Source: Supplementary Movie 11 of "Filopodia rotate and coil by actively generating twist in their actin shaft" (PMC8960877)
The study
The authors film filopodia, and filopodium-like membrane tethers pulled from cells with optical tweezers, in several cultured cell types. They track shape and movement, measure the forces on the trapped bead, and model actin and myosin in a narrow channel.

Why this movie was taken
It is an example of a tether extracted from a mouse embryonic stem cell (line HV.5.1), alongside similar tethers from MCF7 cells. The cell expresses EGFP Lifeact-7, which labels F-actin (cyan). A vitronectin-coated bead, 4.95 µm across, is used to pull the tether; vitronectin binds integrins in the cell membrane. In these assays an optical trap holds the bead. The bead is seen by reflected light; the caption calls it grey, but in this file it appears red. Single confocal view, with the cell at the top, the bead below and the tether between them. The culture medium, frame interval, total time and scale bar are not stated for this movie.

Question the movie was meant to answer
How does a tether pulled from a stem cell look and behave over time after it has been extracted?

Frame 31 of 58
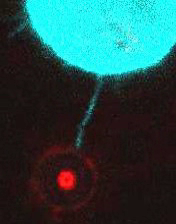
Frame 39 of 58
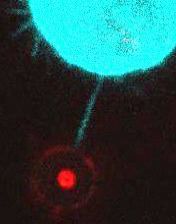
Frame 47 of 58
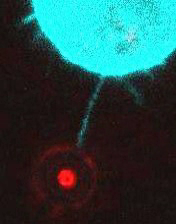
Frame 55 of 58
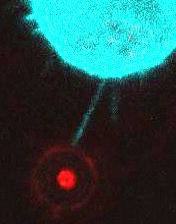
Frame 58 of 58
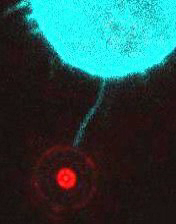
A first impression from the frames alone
A free process sweeps in one direction toward the tether, then fades at nearly constant reach. Seen: faint haze resolves into a process slanting away from the tether. It swings through about 60° toward the tether (notes' estimate) without visibly reversing. The root shifts along the surface, the root dims before the tip, and the process fades without first shortening. The tether base hardly moves meanwhile. Inference: a one-way swing that enters and then leaves the focal plane is what a tilted filopodium tracing part of a cone would look like, driven by rotation or twist at its base. The neighbouring tether has both ends held, so the same drive could bend it rather than sweep it. Fluid flow, cortical flow and focus drift remain alternatives.

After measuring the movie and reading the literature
A swinging cell finger beside a pulled tether
Beside a tether pulled from one mouse stem cell, one thin free finger swings roughly 40 to 60 degrees toward the tether and fades out without shortening first, which looks like one partial example of the free-filopodium sweeping that the paper already reports.

What cannot be tested comes first. One confocal plane cannot show a full turn, handedness, base twist or a drive shared with the tether, and no passive bead or inhibitor is available. One test that might have favoured a loop failed. In smoothed data, a dim haze seemed to sweep continuously away from the tether over frames 28-44. Without smoothing it sits at one place in frames 30-34, vanishes at 35, and reappears about nine degrees away. Only a drift of about five degrees, ending in a turn at frames 44-45, remains. The earlier haze may well be another process.

The observation itself stands, for one process in one cell. The process appears slanting away from the tether, swings toward it and is almost gone by frame 58. It scores 9-23 grey levels in frames 45-56, against at most 2.5 in empty background. The swing is about 40 degrees over well-measured frames and about 60 if the poor fit at frame 45 counts. Unsmoothed positions advance with rho 0.98, with three small backward steps among twelve. The inner part dims before the outer part, and the reach holds while it fades. Its root travels about 29 pixels while the tether base moves about three the other way.

The likeliest cause is a tilted free filopodium moving actively through the focal plane. A cone-like path is possible, but the moving root, the missing full turn and the uncertain haze keep it below even odds. A back-and-forth swing or a base sliding along the surface explains much of the same data. Focus drift is unlikely, since bead and tether stay sharp. Flow and cell rolling are weakened but not excluded: a left protrusion moves in the same sense during the sweep, though far more slowly.

Sideways movement of free processes is visible by eye in 4 of 4 other movies opened, and a close match in 1 of 4, the MCF7 tether of Movie 10, where another process drifts out and back. The other stem-cell movie could not be tracked.

The paper already reports the phenomenon. Free filopodia rotate, including in this cell line, tips are traced round loops, and Fig. 7 draws free filopodia rotating and held ones buckling. Growth-cone filopodia rotate too. I found no description of this particular process, and that single instance is all that is new. Interest is low.

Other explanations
1. Back-and-forth swing, or base sliding along the surface, with changing tilt (about 30%). For: root travel; turn at f44-45. Against: outer part brightens as the inner part dims, so height or tilt must also change. Not excluded.
2. Two or more different processes in the haze period (about 40%, raised after a check: no detection at f35 and a jump from 88 to 79 deg). Affects the loop reading only, not the bright sweep.
3. Cortical flow or rolling of the cell (about 15-20%). For: root travel; cell centre moves x 96 to 116 px over f1-45, then stays at 114-116. Against: during the sweep the tether base moves only 3 px, the other way; the process changes angle as well as position. My earlier argument that a left protrusion (L2, +0.5 deg/frame) moves opposite to the haze is weaker now that the haze drift is small; during the sweep L2 moves +0.1 to +0.2 deg/frame, the same sense but far slower than +1.2.
4. Fluid flow (about 8%). No passive particle in view, so not excluded; the left protrusion barely moves during the sweep.
5. Focus drift across a fixed rod (about 5%). Would shift, not turn, a straight rod; focus markers steady.
6. Compression or bleaching (<2%): neighbouring tether brightness steady.
Not exclusive, so figures do not sum to 100%.

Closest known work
Nearest: PMC8960877 (source; opened, passages and figures). Same: free filopodia sweep and rotate, including in this line; free-rotates versus held-buckles is drawn in Fig. 7f,i. Differs: this one process beside this tether is not described. Left as new: only this single instance.
PMC5736583 (opened, passages): growth-cone filopodia rotate as a right-handed screw in 3D; earlier tracked on a single 2D focal plane. Same: rotating filopodia seen in one plane. Differs: neurons, handedness resolved.
PMC2910478 (not opened, abstract): some filopodia stationary, others lateral; a lead for base sliding.
PMC6689027 (not opened, abstract): trapped beads pulling filopodia tips, myosin IIA and formin dependence; not sweeping.

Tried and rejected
Continuous opposite sweep over f28-44 with rho -0.99: largely produced by smoothing over time and dropped after the unsmoothed refit. Blob segmentation failed because the cell halo merged with the process. The tracker for the upper-left protrusion L1 stuck at its window edge. The 9-13 px ring tracker jumped to another stub after f53. Earlier cycle: no ordered drift in f8-24 (rho -0.20 to -0.33) and none in f1-27 unsmoothed (rho 0.16), so no periodicity; the f15-27 trend was a tracker jump to the window edge. No deg/s, because the frame interval is not stated. Movie 5 polar kymographs too crowded to quantify. Haze width as a defocus test: inconclusive.

